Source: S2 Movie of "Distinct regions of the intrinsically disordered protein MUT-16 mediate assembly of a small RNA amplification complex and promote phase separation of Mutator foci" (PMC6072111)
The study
The authors examine how MUT-16, a protein with long stretches of predicted disorder, contributes to Mutator foci, which are small RNA-silencing compartments at the periphery of germ cell nuclei. They make deletions and fragments of MUT-16 and test the physical properties of the foci in worms.

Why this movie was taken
It is a fluorescence recovery after photobleaching (FRAP) experiment in the germline of worms expressing MUT-16::GFP (green). Single panel, laser scanning confocal, 63x oil objective. The dashed circle marks the one Mutator focus that is bleached; because foci are under 500 nm, the whole focus is bleached. The printed clock (bottom right) is in seconds, from 0 to 96.0; bleaching is at 2 s. According to the methods, two images were taken before bleaching, then 10 at 0.44 s intervals and 10 at 10 s intervals, so frame spacing is uneven. No scale bar is shown.

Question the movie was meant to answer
What happens to the MUT-16::GFP signal at the circled focus after bleaching, and over what time, compared with foci that were not targeted?

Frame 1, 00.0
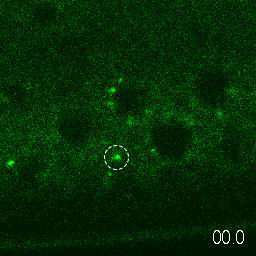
The germ cells here are in a resting, pre-bleach state, with MUT-16::GFP divided between small bright Mutator foci and a dim, grainy pool in the surrounding cytoplasm. The germ cell nuclei appear as rounded dark areas because they contain little MUT-16. Several foci sit along their edges, including a short row beside one nucleus, as expected for a perinuclear compartment. The circled focus is bright and intact but touches no obvious nucleus, which probably lies partly outside this thin optical section.

From other work, MUT-16 is the scaffold that gathers Mutator proteins, including a nuclease and RNA-dependent RNA polymerase machinery, next to P granules. There they amplify the small RNAs that silence transposons and other targets. What is unknown here is whether the scaffold is fixed in place or constantly exchanging.

Bleaching will destroy the fluorescence of MUT-16::GFP in the circled focus without necessarily removing the protein. Because the whole focus is bleached, any returning signal must come mainly from unbleached molecules entering from outside, most likely from the cytoplasmic pool, so recovery will report exchange rather than internal mixing. A stable scaffold would stay dark. The untargeted foci will show how much signal is lost to imaging or focus drift.

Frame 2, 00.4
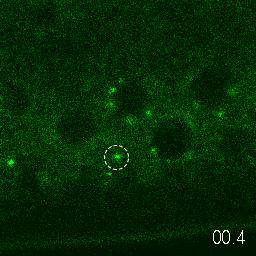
The germ cells remain in their resting state: the circled Mutator focus holds its MUT-16::GFP, about as bright and in the same place as 0.4 s earlier, and the row of foci beside the neighbouring nucleus also stays put. This is the second pre-bleach image, so it sets the baseline against which loss and return of signal can be judged.

A focus between two nuclei looks sharper than before, but a single noisy frame cannot show that it gained protein; photon noise or a slight focus shift explains this just as well.

The constant brightness does not reveal whether the scaffold is fixed. A focus whose MUT-16 molecules leave and enter at equal rates would look identical to one whose molecules never move, and only bleaching can separate the two. The foci's steady positions do suggest they are held in place, probably by attachment at nuclear edges, although 0.4 s is too short to test that.

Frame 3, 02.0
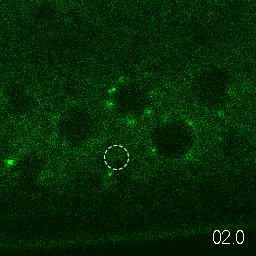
The circled Mutator focus has lost its visible MUT-16::GFP signal, because the laser pulse has destroyed the GFP there; the MUT-16 scaffold itself is probably still in place, now unlabelled. The loss is local: the small focus just outside the circle and those along the neighbouring nuclei still shine, so neither a general dissolution of foci nor a large focus shift readily explains it. Some foci beside the rightmost nucleus look fainter and one at the edge of the large nucleus looks sharper, which probably reflects noise or a slight change of focal plane.

Inside the circle the haze is about as bright as nearby cytoplasm, with no dark hole. Dispersed MUT-16::GFP may have diffused back before this image was taken, although a bleached area smaller than the circle, or autofluorescence, would look the same. If fluorescent molecules are already at hand, the focus has not yet visibly captured them, and this near-complete loss is the starting point for recovery.

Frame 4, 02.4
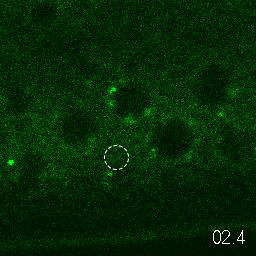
The bleached Mutator focus has not visibly regained MUT-16::GFP 0.4 s after the pulse: the circle still holds only a haze like the nearby cytoplasm, with no spot rising above it. The neighbouring focus just outside the circle persists, so the missing signal is still specific to the target.

A soluble protein can usually cross a distance as short as a focus's width in well under a second, so delivery alone probably does not explain the delay. More likely, the bleached MUT-16 molecules still occupy their places in the scaffold and must leave before fluorescent ones can replace them. The interval is still too short to tell slow exchange from none, and a small gain would be lost in the noise.

One focus near the rightmost nucleus is clearer again while one on the large nucleus has faded, which supports noise or slight focal movement rather than real gain or loss of protein.

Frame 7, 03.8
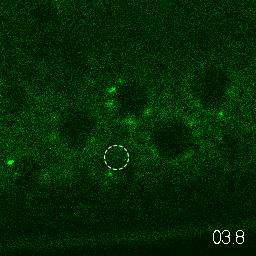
The bleached Mutator focus still has no visible MUT-16::GFP 1.8 s after the pulse. The circle holds only cytoplasm-like haze, while the small focus just outside it and the row beside the neighbouring nucleus persist in place, so focus drift or general fading does not readily explain the dark target.

Any exchange is therefore too slow to rebuild a visible focus in about two seconds, which fits MUT-16 molecules being held by multiple contacts in the scaffold and released only occasionally. The earlier argument from diffusion needs a qualification: refilling a dense focus from a dilute pool means collecting molecules from a volume much larger than the focus, so supply could add to the delay, especially if cytoplasmic MUT-16 travels in large complexes. A fixed scaffold remains equally possible.

Signal along the lower edge of the large nucleus now looks more drawn out, but its shape varies too much with noise and focal plane to show that foci are fusing or spreading.

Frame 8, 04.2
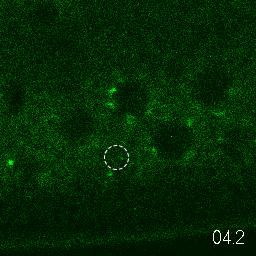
The bleached Mutator focus has still not clearly regained MUT-16::GFP 2.2 s after the pulse. A faint speck lies slightly off the circle's centre, where the previous image showed none. It could be the first fluorescent molecules joining the scaffold, but it is barely above the cytoplasmic grain and no larger than the flicker of untargeted foci, so only persistence and growth in later images would make it recovery.

Simple exchange would refill the focus fastest at the start. If half the molecules were replaced every two seconds, a distinct spot should probably be visible by now, so any turnover is likely slower, or involves only a small fraction of the MUT-16.

The focus just outside the circle and the brightest foci beside the neighbouring nucleus persist. The drawn-out signal at the large nucleus is compact again, which argues against lasting fusion or spreading there.

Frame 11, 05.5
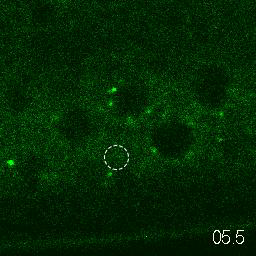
The bleached Mutator focus still shows no sustained MUT-16::GFP recovery 3.5 s after the pulse. The faint speck noted at 4.2 s did not persist or grow; the circle again holds only diffuse, cytoplasm-like grain, so that speck was probably noise rather than new molecules joining the scaffold.

The limit on exchange therefore tightens: a mostly mobile focus with a half-time of about three seconds should be near half its original brightness by now. MUT-16 is probably held for longer than this, although seconds of darkness cannot separate slow turnover over tens of seconds from a fixed scaffold.

The brightest untargeted foci and the small one just outside the circle remain, so imaging has not bleached the germline generally. At the large nucleus, one focus has sharpened while another on the opposite edge has faded. Such opposite changes fit noise or slight focal movement, which could also hide a very weak recovery in the target.

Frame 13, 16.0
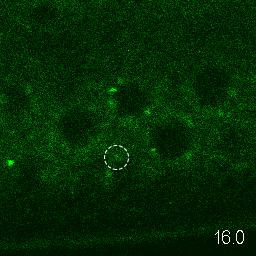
The bleached Mutator focus has begun to regain MUT-16::GFP 14 s after the pulse. A faint, grainy patch lies near the circle's centre, carrying roughly a fifth of the original signal, which is more than the grain of empty cytoplasm usually produces; a weaker hint was already there at 6.0 s. Fluorescent MUT-16 is probably replacing bleached molecules in a surviving scaffold, although one image of so dim a patch needs confirming.

Most of the focus's MUT-16 has clearly not been replaced, so any exchange probably takes tens of seconds or involves a minority of molecules.

The comparison is now less clean. The brightest untargeted focus remains strong, but the small one just outside the circle, one in the neighbouring row and one beside the rightmost nucleus look dimmer or more diffuse than at 5.5 s. Such uneven dimming fits a slight change of focal plane better than uniform imaging loss or general dissolution, and the same shift could hide some recovery in the target.

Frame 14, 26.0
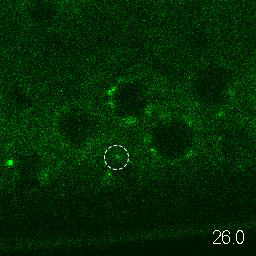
The bleached Mutator focus is regaining MUT-16::GFP, reaching about a third of its original signal 24 s after the pulse. The grainy patch of 16.0 s has become a small, compact spot in the same place near the circle's centre, which is the persistence that the speck at 4.2 s lacked. Fluorescent molecules are probably entering from the cytoplasm and taking places vacated by bleached ones in a scaffold that survived the pulse. A completely fixed scaffold becomes unlikely, but about two thirds of the signal is still missing, so most of the MUT-16 has not been replaced.

Some caution remains, because untargeted foci also sharpened: the small one just outside the circle, and one beneath the nucleus that carries the row. They were never bleached, so their change probably reflects a return toward focus, which supports the earlier reading of their dimming. The same shift could exaggerate the target's recovery, or reveal residual unbleached protein above or below the previous plane.

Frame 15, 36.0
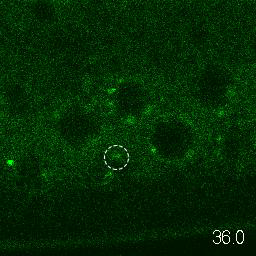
The bleached Mutator focus keeps its weak MUT-16::GFP signal 34 s after the pulse and may have gained a little more. A patch lies near the circle's centre for the third image in a row, now broader than the compact spot at 26.0 s but not clearly brighter at its peak. This persistence strengthens the case for fluorescent MUT-16 slowly entering a surviving scaffold. The broadening itself could be noise or slight defocus, so it does not show that the focus has grown.

The signal remains well below its pre-bleach level, so most of the original MUT-16::GFP signal has not returned after half a minute. Either turnover is slow throughout, or a small mobile fraction has exchanged while the rest stays bound; only a later rise or plateau can separate these.

Untargeted foci change in opposite directions: the row beside the neighbouring nucleus dims, while one focus at the large nucleus sharpens and the brightest focus holds steady. This again fits small focal movement better than general bleaching.

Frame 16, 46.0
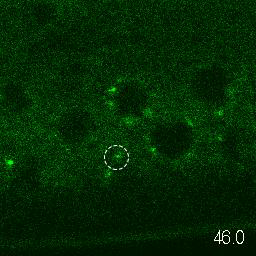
The bleached Mutator focus has regained about half of its MUT-16::GFP signal 44 s after the pulse, up from about a third at 36.0 s. The broad patch is again a distinct spot near the circle's centre, so the earlier broadening was probably noise or defocus rather than growth. A fourth consecutive appearance in nearly the same place favours fluorescent MUT-16 joining a surviving scaffold over chance grain or a new focus forming elsewhere.

Roughly half of the MUT-16 is therefore probably exchangeable within this time, too much for a scaffold with only a minor mobile fraction. The missing half could follow by the same exchange or stay bound.

The optical section has probably shifted a little: the nucleus left of the row shows a smaller dark profile, a focus on the large nucleus's upper edge has sharpened, and a faint one near the brightest focus has faded. The target's gain could partly share that cause. The brightest focus persists, arguing against substantial imaging loss.

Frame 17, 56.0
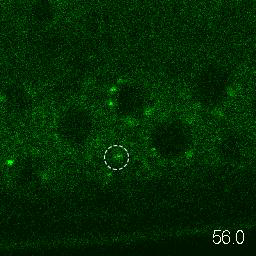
The bleached Mutator focus keeps about half of its original MUT-16::GFP signal 54 s after the pulse, with no clear gain over the previous image. The spot near the circle's centre is slightly more diffuse than at 46.0 s and no brighter, while its total signal has held, so the return seen then was not a flicker.

If all the MUT-16 exchanged as one population, its half-time would be somewhere near 45 to 55 s. Alternatively, about half of the molecules exchange faster and the rest remain bound in the scaffold. The present pause hints at such a plateau, but one noisy interval cannot establish it.

The optical section has probably shifted again: one focus in the row and another at the large nucleus's lower edge have sharpened, while that nucleus's upper-edge focus and the small one outside the circle have faded. That shift could mask a modest gain in the target. The brightest untargeted focus persists, so imaging loss does not readily explain the signal still missing.

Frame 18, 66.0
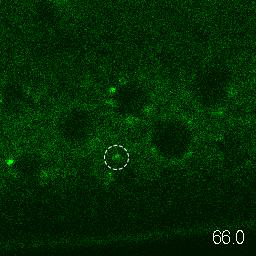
The bleached Mutator focus holds about half of its original MUT-16::GFP signal 64 s after the pulse, without a clear further gain. The diffuse patch of 56.0 s is again a small, rounded spot near the circle's centre, so its shape varies with noise and focal plane while its amount of fluorescent MUT-16 stays nearly steady.

Three images at about the same level since 46 s support a plateau, in which roughly half of the MUT-16 has exchanged and the other half stays bound. Slow exchange of the remainder is still possible, because a gain of several percent per interval would be lost in this noise.

Small focal movement continues: the lower focus of the row has faded while the upper one holds, and a dark nuclear profile beside the brightest focus is clearer. That focus remains strong, so general imaging loss still does not explain the target's shortfall, although the movement could mask a small gain.

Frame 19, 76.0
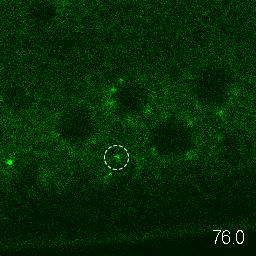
The bleached Mutator focus has become sharper by 74 s after the pulse without clearly gaining MUT-16::GFP overall. Its spot keeps its place near the circle's centre, and the peak stands out more than at 66.0 s, but the spot is also narrower and its total signal remains about half of the original. The change could be fluorescent MUT-16 concentrating at the core of the scaffold, or simply a better-focused view of the same amount. It therefore does not yet overturn the plateau favoured in the last two notes.

A focal cause is plausible, because the optical section has probably moved again. The nucleus left of the row shows a larger, darker profile, the small focus just outside the circle has changed shape, and the row's brightest focus has dimmed while the one above it has sharpened. The target's change is no larger than these changes in unbleached foci. The brightest untargeted focus again persists.

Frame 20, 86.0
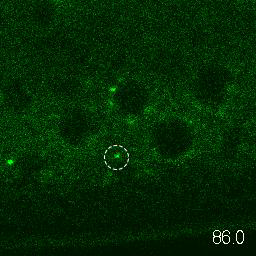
The bleached Mutator focus shows its clearest recovery so far by 84 s after the pulse. The peak of MUT-16::GFP at its centre is now nearly as bright as before bleaching, but the spot is narrower than the original focus, so its total signal is only about 55 to 75 percent of the starting level, depending on how much of the surround is counted. Fluorescent MUT-16 has probably continued to replace bleached molecules, mainly where the scaffold's core lies. A strict plateau at one half looks less likely, although a fraction that stays bound would still account for the missing signal.

Focal movement may exaggerate the gain: the upper focus of the neighbouring row has also brightened, the one across that nucleus has blurred, and the small focus just outside the circle has faded. Unbleached foci vary this much from image to image, so a single rise cannot prove new exchange. The nearest neighbour's fading means a shared shift does not simply explain it, although foci at different depths can respond oppositely. The brightest untargeted focus holds steady.

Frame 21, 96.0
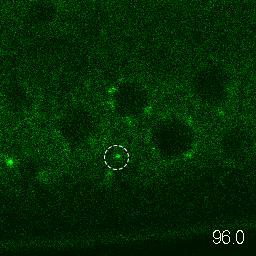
The bleached Mutator focus keeps the MUT-16::GFP it has regained, 94 s after the pulse, with no clear further gain: its spot is in the same place, as bright at its peak and as narrow as at 86.0 s. The level seen then has therefore lasted one more image, with a near-original peak and roughly 55 to 80 percent of the original signal, supporting fluorescent MUT-16 replacing bleached molecules in a scaffold that kept its position.

The whole record shows no sustained signal for several seconds, about a fifth of it back by 16 s, a third by 26 s, half by 46 to 66 s, and somewhat more by 86 to 96 s. That fits a large share of MUT-16 exchanging over tens of seconds. The movie ends too early, and one focus is too noisy, to separate continuing slow turnover from a plateau with a long-bound fraction.

Unbleached foci at the large and rightmost nuclei have sharpened, so focal movement still limits how precisely the recovery can be judged. The brightest untargeted focus remains strong, arguing against substantial imaging loss.

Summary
MUT-16 scaffolds Mutator foci, which gather small RNA-amplifying proteins near germ cell nuclei. Before bleaching (0 to 0.4 s), MUT-16::GFP was concentrated in small foci above a dim cytoplasmic signal. By 2.0 s the pulse had removed over 90 percent of the circled focus's signal while other foci still shone, so the loss was local. The scaffold itself probably survived, carrying bleached GFP.

No sustained signal returned in the images to 5.5 s. About a fifth of the original signal was back at 16.0 s and a third at 26.0 to 36.0 s. The level stood near half from 46.0 to 66.0 s. By 86.0 to 96.0 s the peak was almost as bright as before bleaching, but the spot was narrower, so its total remained below the original. Fluorescent MUT-16, most likely from the cytoplasm, was probably replacing bleached molecules in place. Release from scaffold contacts may limit the rate, although slow supply could contribute. Untargeted foci fluctuated with noise and focal movement, but the brightest stayed close to its starting level.

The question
The movie answers this partly. MUT-16::GFP in the circled focus disappears at bleaching (0.4 versus 2.0 s), stays without sustained return through 5.5 s, regains about a third by 26.0 s and about half by 46.0 s. It reaches roughly 55 to 80 percent by 86.0 to 96.0 s, depending on how much of the surround is counted. Substantial recovery therefore takes tens of seconds and is probably incomplete when the movie ends. Untargeted foci show no comparable abrupt loss followed by gradual return. The brightest ends only a few percent dimmer; the weaker ones flicker in both directions and together end about a sixth to a fifth dimmer, so focal drift or imaging loss could hide some of the target's recovery. The movie supports exchange of a large share of MUT-16, but one noisy focus in a shifting optical section cannot give a reliable half-time or mobile fraction. A plateau near 60 percent reached with a half-time of 20 to 30 s and slower, nearly complete turnover both fit.

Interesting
First, the returning spot forms at the original position, to within a small part of the focus's own width, and ends narrower than the original. This could mean that the bleached scaffold, or an anchor at the nuclear edge or P granule, keeps recruiting MUT-16, with its core refilling first. I am confident about the position, less about the cause, and a change of focus could explain the narrowing. Imaging a second-colour P granule or nuclear pore marker, with MUT-16 carrying an unbleached tag, would test it.

Second, cytoplasm-like haze fills the circle at 2.0 s, long before the focus recovers. Dispersed MUT-16 may move much faster than scaffold-bound MUT-16. Confidence is low, because autofluorescence or a smaller bleached area would look similar. Bleaching cytoplasm alone, with untagged worms as controls, or fluorescence correlation spectroscopy, would test it.

Third, the upper foci in the row remain in nearly the same places without clear lasting fusion, although their visibility varies. Anchoring or a gel-like scaffold could keep them apart. I am moderately sure of the separation, but 96 s is short. Longer three-dimensional imaging, with nuclear pore components depleted, could test anchoring.

